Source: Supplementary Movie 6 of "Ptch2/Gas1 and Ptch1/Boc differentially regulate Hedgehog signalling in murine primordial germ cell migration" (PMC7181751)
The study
The authors ask whether and how Hedgehog signalling acts on primordial germ cells (PGCs), the precursors of eggs and sperm, which migrate through the mouse embryo to the genital ridges. They use embryo slices, dissociated cultures and drugs that activate or block the pathway.

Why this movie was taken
It is one of a set (Movies 5-10) filming non-directional movement of PGCs outside the embryo under different treatments. Genital ridges from E10.5 Stella-GFP mouse embryos were dissociated into single cells and plated on a mitomycin-C-treated NIH3T3 feeder layer. This dish received 40 µM purmorphamine, a Hedgehog pathway agonist; the solvent control (DMF) is Movie 5. Green is Stella-GFP, marking PGCs; the grey transmitted-light image shows the other cells, which are unlabelled. Single field, confocal, one image every 15 min for 16 h. No clock or scale bar is visible in the frames supplied; scale not given.

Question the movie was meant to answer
How do individual GFP-positive PGCs move over time in culture when the Hedgehog agonist is present, compared with solvent alone?

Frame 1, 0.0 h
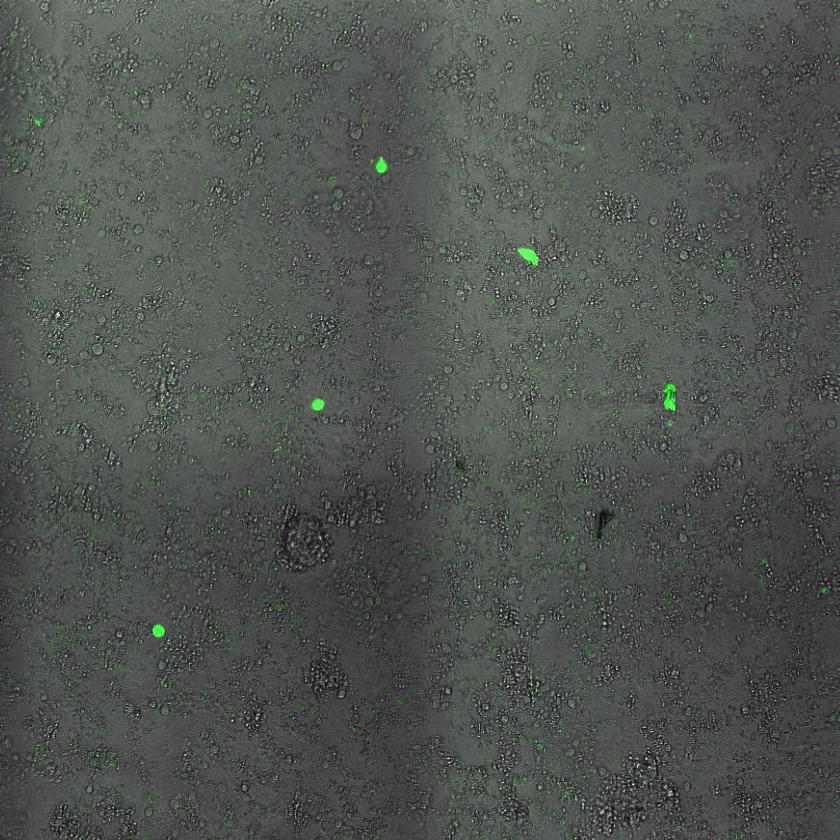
Primordial germ cells at E10.5 are finishing their migration into the genital ridges, and here they have been removed from that tissue and scattered as single cells over mitotically arrested NIH3T3 fibroblasts. In the embryo they crawl using actomyosin-driven protrusions, with somatic cells supplying survival and motility factors such as Kit ligand. In the dish the feeders and co-plated ridge cells probably replace some of that support, but the tissue's organised guidance cues are lost, so the experiment tests how readily the cells move rather than where they head. Purmorphamine binds and activates Smoothened, the Hedgehog signal transducer, without needing ligand. NIH3T3 cells also respond to Hedgehog, so an effect could reach the germ cells indirectly.

Stella-GFP identifies only about five bright germ cells, well separated among many unlabelled cells and granular clumps. They are already in different states: two are round, as expected of unpolarised or weakly attached cells; one is teardrop-shaped and one elongated, suggesting polarisation and adhesion. A fifth signal is ragged and lobed, and could be a protruding cell, touching cells or a fragmenting one. The fainter specks may be debris or autofluorescence. Shape alone cannot show movement, so this frame provides starting positions, and any drug effect must be judged against the solvent movie.

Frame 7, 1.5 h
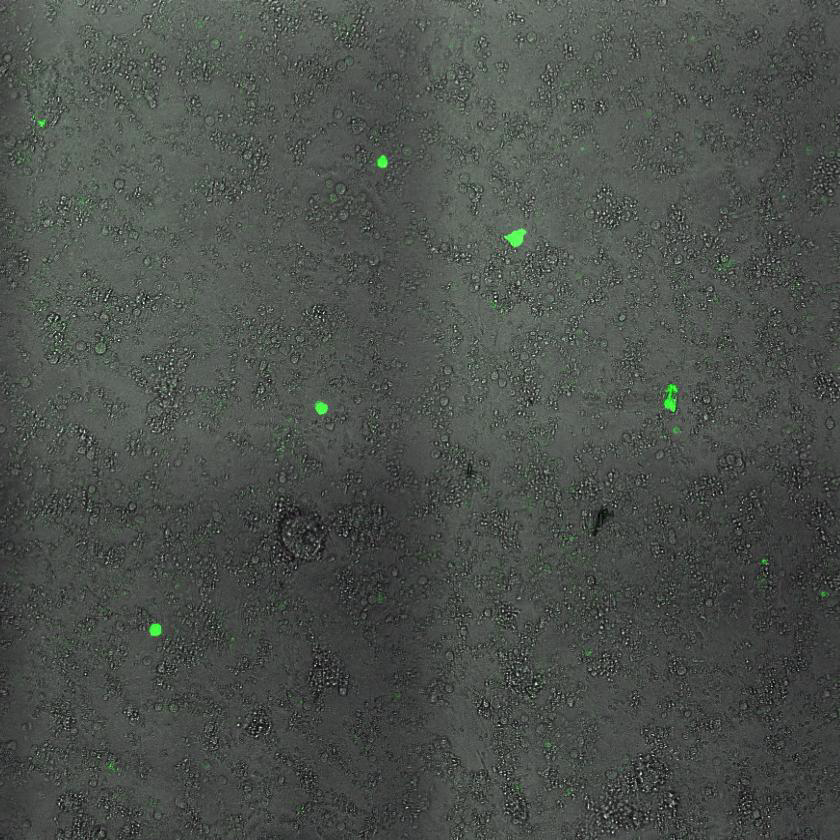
One germ cell is now crawling, while the others mostly reshape in place. The elongated cell first stretches, with a tapered leading end and a thin tail, then between about 0.2 and 0.5 h draws its body up toward that leading end and shortens. This extend-then-contract step probably reflects actin-driven protrusion, new adhesion, and myosin-driven retraction of the rear. It carries the cell roughly one body length. The cell then slows and puts out lobes on several sides, ending angular, as if its single front had broken down into competing protrusions. That fits exploratory movement without a stable guidance cue.

The formerly round central cell briefly elongates and forms a small bulge but gains little ground, so protrusion alone is not producing travel. The teardrop cell loses its point and becomes compact. The ragged signal keeps its shape and place, which weakens the protruding-cell reading and favours a damaged cell or remnants. Such differences within one dish cannot yet be credited to purmorphamine.

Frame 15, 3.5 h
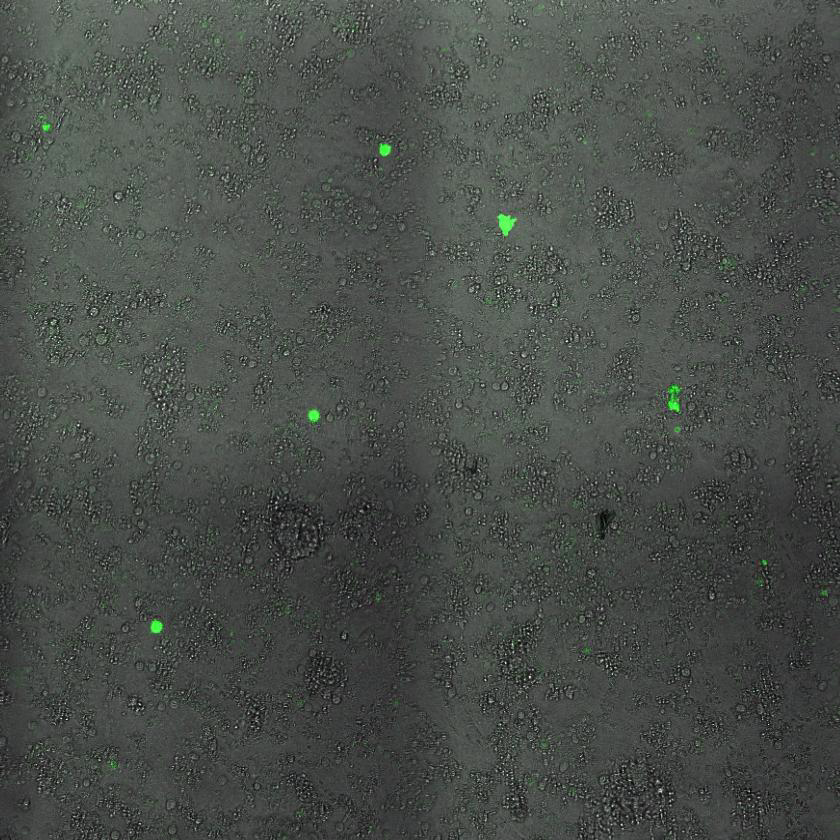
The most active germ cell keeps remodelling its front without settling on one protrusion. It stretches along one axis at 1.8 to 2.0 h, rounds up by 2.2 h, then re-extends along a different axis at 2.8 to 3.2 h and ends with several short points. All this shape change carries it only about one body length, mostly between 1.8 and 2.5 h, yet the net step continues the heading of its first advance. Its body therefore keeps a bias that its outline does not show. Actin-rich protrusions are probably forming and being withdrawn faster than most can anchor and pull the body forward, though uneven grip on the patchy layer would look the same.

Two smaller cells now creep too. The one nearest the crawler pushes out a small bulge on its leading side at 2.2 and 2.8 h, rounds up, and advances about a body length. The central cell, which gained little ground earlier, briefly tapers, rounds up and shifts slightly less, in roughly the opposite direction. Opposed paths argue against stage drift and a shared cue. The remaining round cell barely moves, and the ragged signal hardly changes.

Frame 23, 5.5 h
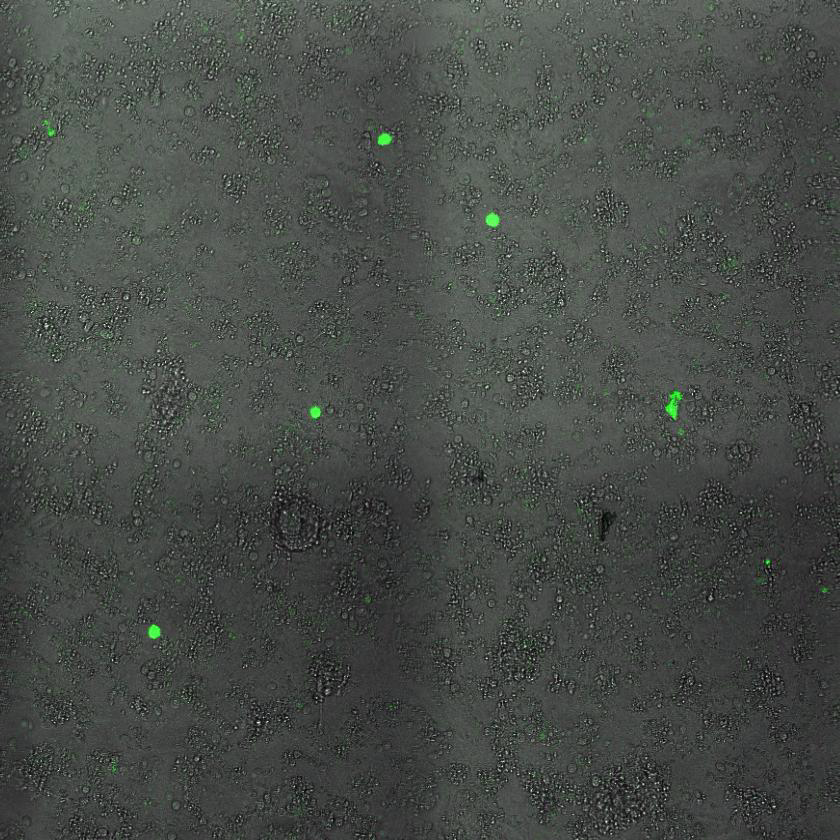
The most active germ cell gives up its competing protrusions and rounds up. It withdraws its points by about 4.2 h while shifting roughly one body length. It then broadens and puts out short lateral protrusions at 4.8 h, but is small and round by 5.2 h and stays so, its outline covering little more than half the area it did at 4.8 h. Cortical contraction with loss of adhesion is probable; mitotic rounding is possible, but no division is visible.

Its neighbour is now the livelier cell. It forms a side point at 4.5 h, stretches to points at both ends at 5.2 h, then compacts, with a net gain of just under a body length roughly perpendicular to that stretch. The central cell also elongates briefly at 5.2 h and recoils with little progress. Motility thus comes in bouts, with the cells out of step. The formerly static round cell creeps about half its diameter.

The ragged signal closes up into a wedge with a cap at one end but keeps this two-part form and its total brightness, so a living cell and rearranged remnants both remain possible. A small, dim Stella-GFP signal at the edge of the field shifts and trails a faint tail at 4.0 to 4.8 h, so not every dim speck is fixed debris.

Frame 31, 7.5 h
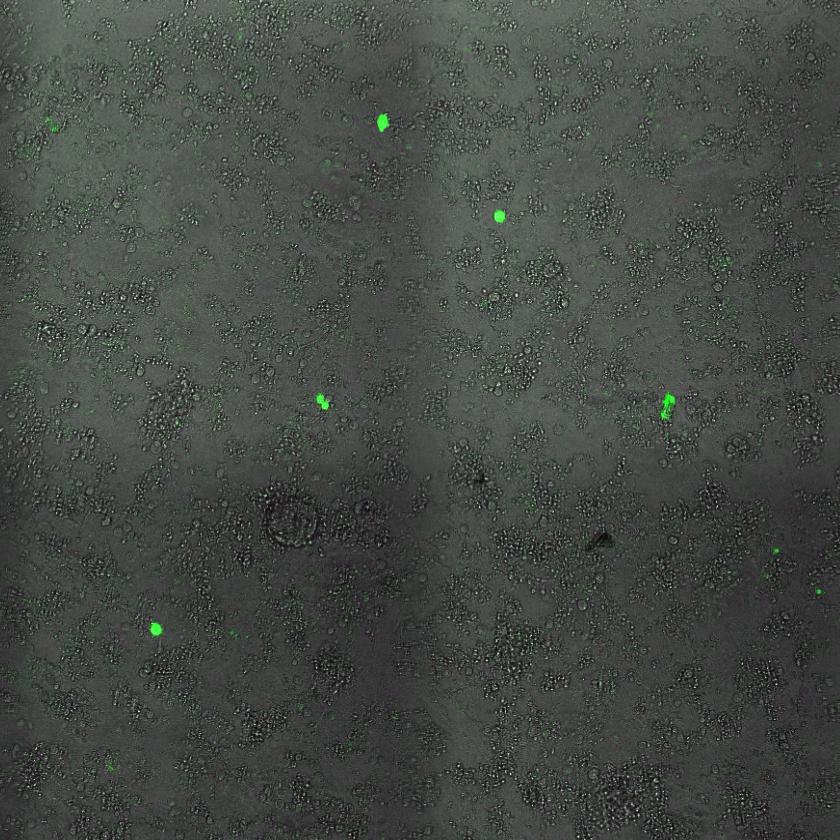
The central germ cell stays rounded while shifting about a body length, then at 7.5 h two smaller touching bodies take its place. Their roughly similar sizes would fit daughters from cytokinesis, and PGCs are known to proliferate at this stage. A single cell pinched by its own cortex, or by squeezing past a neighbour, would look the same, as would apoptotic fragmentation, so only lasting separation would establish division.

The original crawler shows another outcome of rounding: it is briefly lobed at 6.0 h, puts out short points from about 6.2 h, elongates at 6.8 h, changes axis by 7.2 h and rounds up undivided. This weakens mitosis as the reason for its earlier rounding. It gains only about half a body length, mostly between 6.8 and 7.2 h.

Its neighbour is more persistent, stretching along its path from 6.5 h and advancing about a body length, fastest at the end. Probably one protrusive axis now dominates. The remaining round cell hardly moves, while the ragged signal keeps remodelling with little travel.

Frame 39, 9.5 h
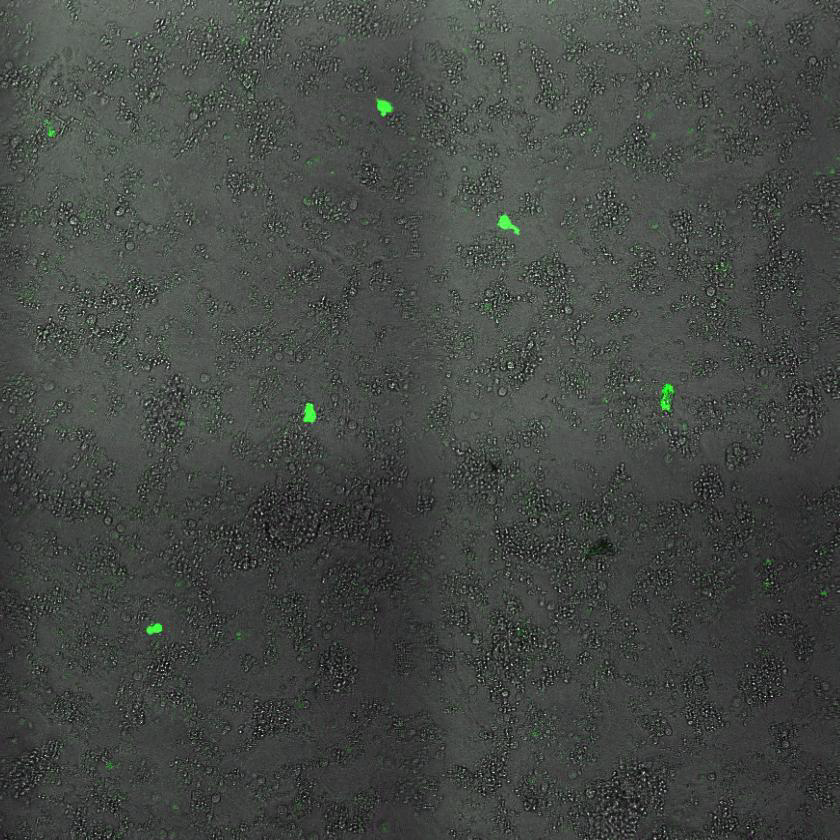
The previously near-static round germ cell has probably divided: between 8.5 and 8.8 h it becomes two smaller, similar, touching bodies, which persist through 9.5 h, favouring cytokinesis over fragmentation, though a deeply constricted cell is possible. The central cell behaves differently. Its two bodies last only to 7.8 h, form one elongated mass by 8.0 h, and that mass then changes axis and spreads into a wedge by 9.5 h while creeping about a body length. One cell that was briefly constricted explains this more simply than two daughters moving as a unit.

The crawler's neighbour advances about a body length along its earlier axis. It pauses from 8.2 to 8.8 h with lobes behind it, then compacts forward by 9.2 h, as if the rear adhesions had released.

The original crawler withdraws a thin process seen at 7.8 h, then extends another from 8.8 h that swings without pulling the body far, probably because its tip grips poorly. The ragged signal stays patchy and shifts only slightly.

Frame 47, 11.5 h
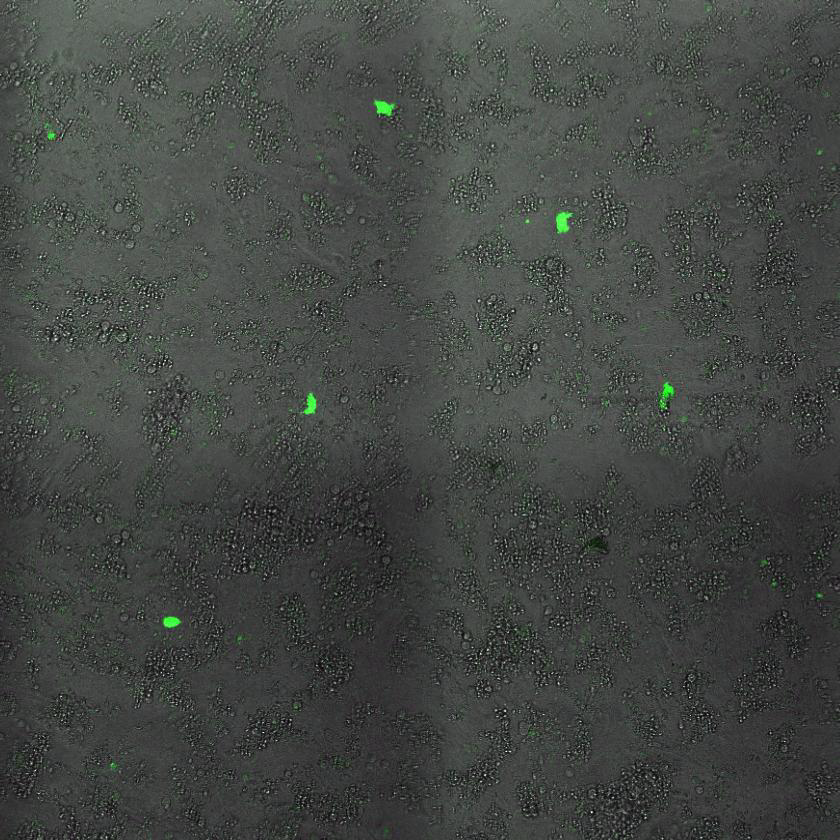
The original crawler finally turns protrusion into sustained travel, covering about three body lengths. Its swinging process gives way to short processes on the leading side by 10.2 h, and the body keeps following them, probably because the front now grips and the actomyosin cortex pulls the rear forward. A small Stella-GFP-positive fragment appears behind it at 10.5 h and stays put as the cell moves on, so a rear attachment probably tore off. By 11.5 h the cell is blocky, with no clear front.

Its neighbour loses its earlier persistence, changing axis repeatedly and ending almost where it started. The central cell spreads to nearly twice its earlier area by 10.5 h, curves, and withdraws a thin process by 11.2 h, gaining only about half a body length. Its grip on the layer probably increased without producing a dominant front.

The pair formed at 8.8 h closes up: a dimmer lobe lies beside a brighter one at 9.8 h, and one compact body covering less area than the pair remains from 10.0 h. It then creeps about a body length. Daughters lying partly over one another would give this picture, as would a constricted cell relaxing, so division stays probable but unproven. The ragged signal barely travels.

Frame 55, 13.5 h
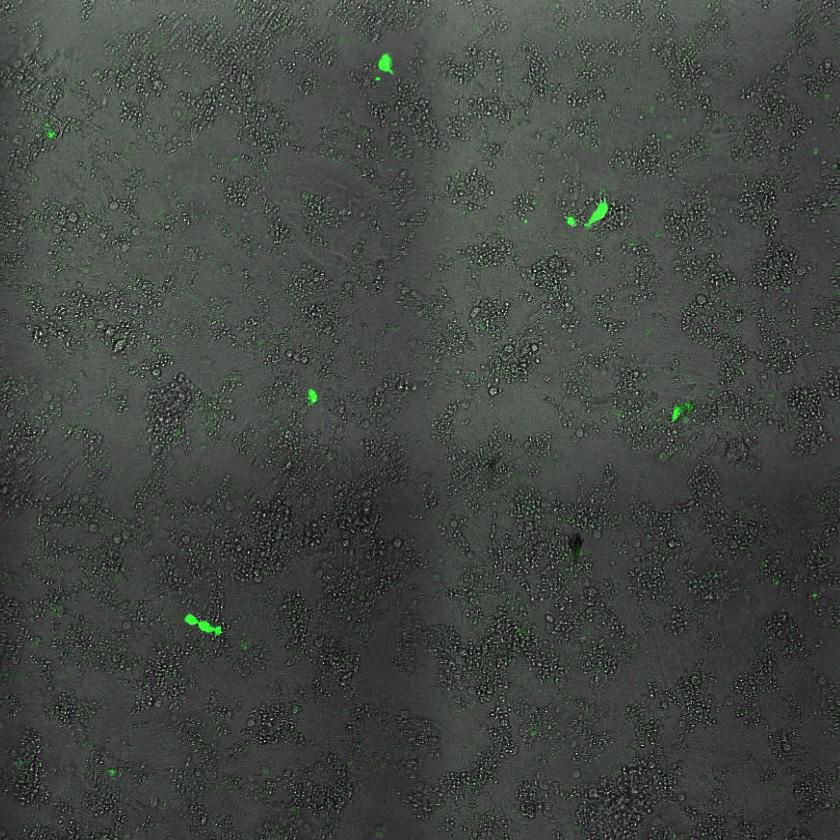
The original crawler leaves part of itself behind while moving on. A trailing lobe forms by 12.2 h and pinches off from 12.8 h; a thin thread still joins it to the cell at 13.0 h and is gone by 13.2 h. The piece stays almost still as the larger body elongates against a clump of unlabelled cells, with a net gain of about two body lengths. This repeats the earlier loss on a larger scale and probably reflects a well-anchored rear drawn into a tether and torn as the front contracts. The unequal sizes argue against ordinary division, but early fragmentation remains possible.

Its neighbour regains persistence, stretching along its path at 11.8 h and advancing about two and a half body lengths, fastest until 12.5 h. It then compacts and slows, with a small fragment behind it from 13.2 h.

The probable pair from 8.8 h creeps about two round-cell diameters, is two-lobed from 12.0 h and becomes a three-beaded chain at 13.5 h, its visible area nearly doubled. Daughters spreading and pulling apart fit best; constrictions in one stretched cell or fragmentation are possible. The central cell shrinks in outline by about a third with little travel, through rounding, loss of cytoplasm or sinking from focus. The ragged signal dims in one lobe, so its apparent shift of almost a body length is not clear travel.

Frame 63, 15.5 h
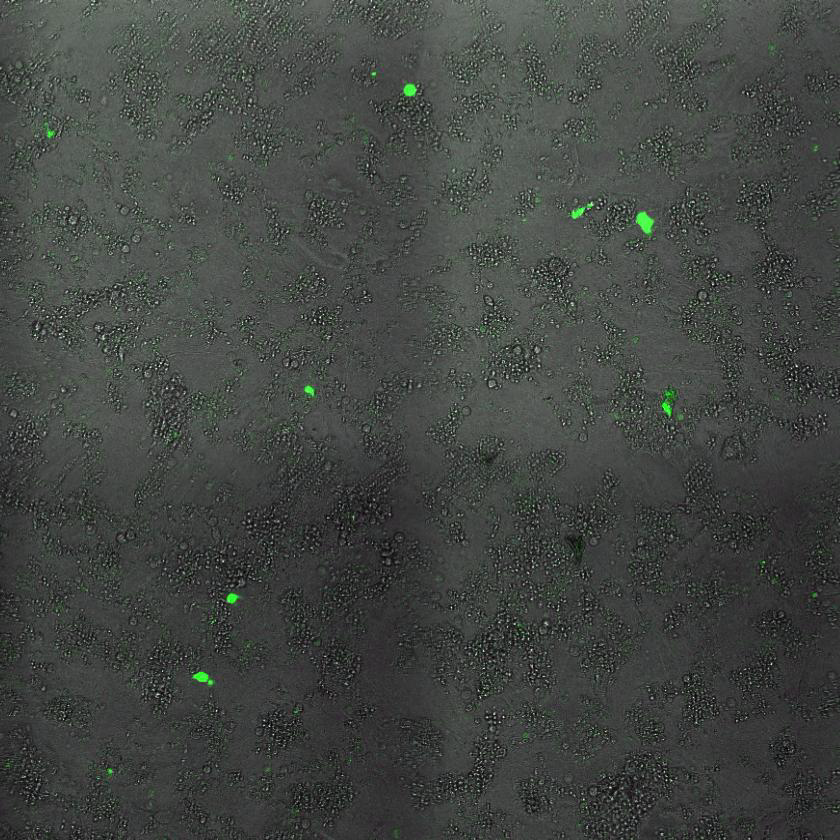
The beaded pair now resolves into two independently crawling germ cells. The chain has already parted at 13.8 h, and two bodies of fairly similar size move off in diverging directions, ending several body lengths apart. Fragments would not be expected to crawl so steadily. They are most simply the daughters of the 8.8 h division, which had stayed pressed together or joined by a bridge, though a later division or two adhering cells remains possible.

The original crawler swings its long axis by 14.2 h and skirts the unlabelled clump, gaining about two and a half body lengths before compacting. The piece it left behind extends a thin process from 14.0 h; the tip looks cut off at 14.2 h but is joined again at 14.5 h, and the piece creeps slightly. It is therefore not inert debris; it may be a motile cytoplast or a small daughter.

The neighbour turns back on its earlier heading, stretching along the new path at 14.2 h, advancing about two body lengths, then rounding up by 15.2 h, probably losing polarity. The central cell shrinks a little further and hardly moves. Its summed Stella-GFP signal is now about half that of its early rounded state, so it may be losing cytoplasm, sickening or leaving the focal plane. The ragged signal barely travels.

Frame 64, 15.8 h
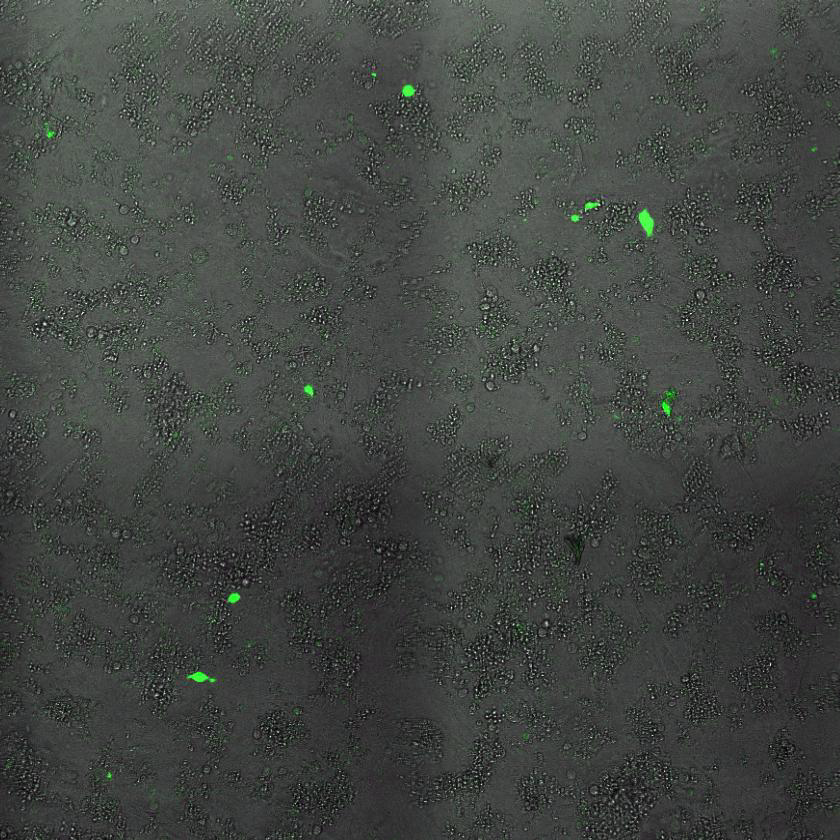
The piece shed earlier by the original crawler now seems to repeat its parent's behaviour. At 15.5 h most of its Stella-GFP lies in the rear body, with a thin process reaching along the edge of the unlabelled clump. By 15.8 h the larger share lies where that process was, leaving a smaller round body behind. Contraction probably drove cytoplasm into an anchored front through a narrowing neck. Whether the neck tore is unsettled: at 14.2 h the tip also looked detached and was continuous again at 14.5 h, so a thread too faint to see could still join them. A motile cytoplast, a fragmenting one and an unequal daughter all remain possible.

The original crawler lengthens and tapers without appreciable travel. The lower of the two probable daughters likewise stretches into a spindle, still trailing a small bead, while its partner shifts only slightly. Both stretches probably reflect renewed polarisation that has not yet become locomotion. The neighbour stays round, and the central cell and ragged signal barely change.

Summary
Primordial germ cells crawl by cycles of protrusion, adhesion and actomyosin contraction; these are inferred here, since only Stella-GFP shape and position are visible. Removed from the ridge's organised cues, the few labelled cells moved in separate bouts, out of step with one another. The original crawler advanced about three body lengths in the first 4 h, then lost ground while extending and withdrawing fronts. From about 10 h it turned protrusion into travel, covering some seven body lengths by 15.8 h while leaving pieces behind. Its neighbour crept about four body lengths one way by 9.5 h, went further by 13.5 h, then turned back and rounded up. A near-static round cell became two touching bodies at 8.8 h, a compact mass by 10.0 h and a chain at 13.5 h. By 13.8 h it had parted into two bodies that crawled apart, probably daughters. The central cell was briefly constricted at 7.5 h, spread, then shrank, ending little more than one body length from its start. The ragged signal remodelled with little travel, its viability uncertain.

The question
The movie answers the question partly. Individual Stella-GFP-positive cells can move in the agonist's presence, intermittently and without a shared direction. Comparing 0.0 and 9.5 h shows modest net displacements; 9.5, 13.5 and 15.8 h show the crawler's long path, the diverging lower cells and the nearly stationary central cell. In the solvent movie (Movie 5), the four cells that can be followed with reasonable confidence ended within about two and a half cell diameters of their starts; here three lineages ended roughly four to nine diameters away. That difference agrees with increased motility but does not establish it. One solvent cell wandered over as long a total path as most cells here, and in the tomatidine dish (Movie 10; tomatidine is generally used as an inactive cyclopamine analogue) one cell ended about as far from its start as the crawler or farther. With about five cells per field, differences between dishes could be chance. An effect could be direct: mouse germ cells lack cilia and respond through non-canonical Smoothened signalling (PMC10387110). The NIH3T3 feeders could respond too. Absolute speeds cannot be given without a scale.

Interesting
First, moving cells left Stella-GFP-positive pieces behind (10.5, 12.8 and 13.2 h). The largest was joined by a thread at 13.0 h that was gone by 13.2 h, and it later extended a process. Strong rear adhesion may tear cytoplasm off, or the cells may be fragmenting. The separation is fairly certain, its cause is not. Membrane and DNA labels with a caspase reporter would distinguish cytoplasts, daughters and apoptosis.

Second, the probable daughters stayed together for about five hours before dispersing. A persistent bridge could delay separation; I am moderately confident of division, but not of a bridge. The central cell's brief constriction, which never led to separation, shows that two touching bodies alone do not prove division. Histone imaging and midbody staining would test both.

Third, three germ-cell lineages moved about twice as fast or more after 9.5 h. Clumping of the unlabelled cells is a poor explanation: it rose gradually from the start, and just as much in the solvent dish, where germ cells showed no consistent late rise. Slow pathway onset is not an obvious one either, since non-canonical responses begin within minutes and canonical GLI activation takes over a day to peak (PMC10387110). Recovery from dissociation or chance in few cells remains possible. Delayed plating, replicate fields and Smoothened-deficient feeders or germ cells would separate these explanations.

